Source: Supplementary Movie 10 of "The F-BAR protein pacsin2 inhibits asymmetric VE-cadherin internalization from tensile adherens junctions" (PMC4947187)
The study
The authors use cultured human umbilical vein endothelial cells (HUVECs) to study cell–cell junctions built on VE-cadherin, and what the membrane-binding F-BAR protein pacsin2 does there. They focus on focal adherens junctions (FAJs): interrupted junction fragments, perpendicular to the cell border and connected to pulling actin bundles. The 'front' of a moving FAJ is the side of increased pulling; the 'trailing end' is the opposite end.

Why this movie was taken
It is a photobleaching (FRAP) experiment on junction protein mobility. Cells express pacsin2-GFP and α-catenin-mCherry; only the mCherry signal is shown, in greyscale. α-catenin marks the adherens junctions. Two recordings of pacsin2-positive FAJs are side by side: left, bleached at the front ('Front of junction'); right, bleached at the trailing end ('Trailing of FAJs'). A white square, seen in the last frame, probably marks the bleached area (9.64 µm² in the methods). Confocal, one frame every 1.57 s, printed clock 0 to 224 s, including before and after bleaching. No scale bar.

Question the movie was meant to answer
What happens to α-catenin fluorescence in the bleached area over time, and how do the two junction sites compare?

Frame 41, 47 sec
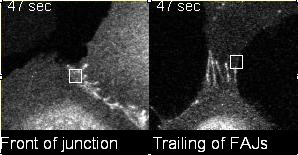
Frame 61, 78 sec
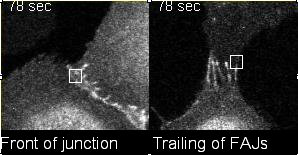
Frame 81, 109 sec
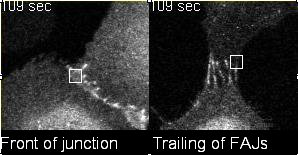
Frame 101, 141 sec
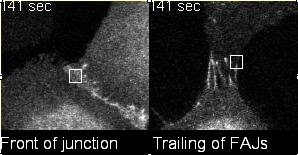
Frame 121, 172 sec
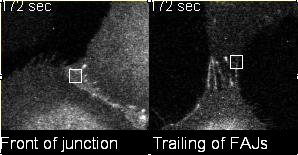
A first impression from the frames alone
A severed α-catenin adhesion fragment travels into the upper cell while neighbouring adhesions in the same bridge move the opposite way. Seen: the streak thins in its middle by 47 s and is divided by about 100 s. Its upper piece becomes a compact, bright dot that ends about 1.7–1.9 µm toward the upper cell. Over the same period the shared upper apex of the leftmost streaks moves about as far toward the lower cell, so the dot starts well below the apex and ends level with it. Field drift cannot give opposite motions a few micrometres apart. The dot's shift looks largest between about 78 and 141 s, around separation, and small after 170 s, as if the link had restrained it. Established: cadherin complexes can be internalised, or carried by actin flow. Inference: the dot could be a trailing fragment taken into the upper cell, perhaps with membrane of both cells (trans-internalised), or an intact two-cell adhesion dragged by the upper cell's actin. Pacsin2 could act at the neck, but it is not displayed.

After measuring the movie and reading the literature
A junction streak splits; its tip moves away
In one bridge between two blood-vessel cells, one adhesion streak thins in its middle and splits, and its far piece rounds up and moves about 2 micrometres towards the upper cell while the rest goes the other way, probably a single example of the junction uptake that the authors and others have already described.

The claim rests on one streak in one recording. Nothing available tests whether its detached piece was enclosed by the upper cell, which cell supplied its alpha-catenin, or what pacsin2 did there.

Two endothelial cells are joined by a narrow bridge crossed by several alpha-catenin streaks, whose lower ends drift toward the lower cell. The streak beside the bleached one is already notched before bleaching. Its neck falls from 45% of the upper piece's peak to 6% by 96-126 s, then to background. The upper piece shortens from about 2 to 1 um and moves about 2.3 um toward the upper cell; the lower piece moves the other way. The track is continuous. Its bleach-corrected signal falls by 17% after the bleach pulse and about 30% overall while its peak rises, which suggests one object compacting with some loss. Drift cannot explain the motion.

The reader's contrast with neighbours is too wide: one upper apex retreats, but the two shorter left streaks keep their upper ends still. The suggested restraint got a direct check. In 80-125 s, as the neck disappears, the dot goes from 0.59 to 1.14 um/min and the lower piece from 0.55 to 1.19. The left streaks' lower ends (0.68 to 0.46) and the lower cell body (0.14 to 0.21) show no such change; the apex rises slightly, 0.84 to 0.92. This fits release of a tether, but in one event, and the dot was moving beforehand.

The pacsin2 channel is partly in print. In the merge after this FRAP (Fig. 6b), a compact red dot lies within the green upper cell without a visible pacsin2 rim, while neighbouring streaks have one. That matches the authors' model of uptake from trailing ends, suppressed by pacsin2, though they do not comment on this dot. Rounding or separation of fragments appears in 3 of 3 other movies opened, with separation itself caught in 2. Opposite motion does not repeat: in movie 11 dot and junction tip travel together.

Transfer between cells is published: VE-cadherin trans-endocytosis with catenins, driven by actomyosin. Movie 11's nearly mCherry-free receiving cell holding alpha-catenin dots suggests it there; movie 10 cannot decide, as both cells carry mCherry. A surface adhesion carried by actin remains possible: its speed is within the paper's range for FAJs.

Verdict: the split and the opposite motion are real; uptake is likely but untested, and known as a process. What remains new is one time-resolved mid-shaft split with both halves speeding up together.

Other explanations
(a) An intact two-cell adhesion broke in two and its upper piece rides the upper cell's actin, still on the surface: about 25%. For: smooth, slow motion; the paper's own FAJs reach about 1.4 um/min, average 0.3 (Fig. 4b), so the dot's 1.1 is within that range. Against: compaction to a dot, and no visible red link in Fig. 6b. Not excluded.

(b) Release of a tether (a contributing cause, not exclusive): about 40%. For: both halves double in speed at 80-125 s, while left lower ends (0.68 to 0.46) and lower cell body (0.14 to 0.21) do not. Against: the dot already moved at about 0.6 with the neck present; the apex is also near its fastest then (0.92); one event; the cause of speeding is untested.

(c) Transfer of lower-cell membrane and alpha-catenin into the upper cell (trans-endocytosis; subtype of the best explanation): about 40%. For: in movie 11 the receiving cell is nearly free of mCherry (21-27 against 15-18 cell-free and 48-65 in the thin donor region) yet holds dots 40-100 above background. Against: in movie 10 the upper cell has mCherry of its own (about 29 against 62-64), and the authors count 9% exo-endocytosed against 81% endocytosed vesicles.

(d) A different object entering the plane: about 4%. Continuous track; signal falls rather than rises.

(e) Drift or focus: about 2%. Opposite local motions.

(f) Damage from the nearby bleach pulse: about 5% as cause. The notch precedes bleaching (0.45 at 0-6 s), but the signal drop between 0-6 s and 10-32 s (66.7 to 57.6) allows some bleach spill, and it may have hastened the split.

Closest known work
Nearest: PMC3946293 (passages read): VE-cadherin-dependent trans-endocytosis in HUVECs. Junction pieces bud off and are pulled into the neighbour with beta-catenin and p120; needs actomyosin contractility and vinculin binding by alpha-catenin; double-membrane structure proposed. Same: junction fragments detach and are pulled into a cell. Different: no tracking of both halves, no pacsin2.

PMC4947187 (source, passages read): internalisation from FAJ trailing ends; does not describe this event.

PMC8110786 (passages read): pacsin2/EHD4/MICAL-L1 tubular compartment at the trailing end; fission role discussed as possible.

PMC13404086 (passages read): these junctions are double-membrane tubes engulfed by the follower cell, with buds on the internalising side.

PMC6159904 (Hayer 2016, engulfed cadherin fingers): could not be opened, so a description there is not excluded.

Left as new: one 1.57 s-resolution record of a mid-shaft split in which both halves move apart and speed up together.

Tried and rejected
First dot tracking locked on to the drawn box and was discarded. A threshold edge for the lower piece gave unstable early values (-0.87 um/min for 0-40 s) and was replaced by a centroid. A 'static' seed in movie 11 found no stable object. My earlier wording that the dot lost only about a sixth of its signal is withdrawn: the loss is 17-36% depending on the windows compared. My earlier statement that movie 5 shows detachment is narrowed: the fragment was already separate in the first close-up frame. Donor identity from cytoplasmic mCherry in movie 10 is not decisive. Searches did not return the original cadherin-finger paper.

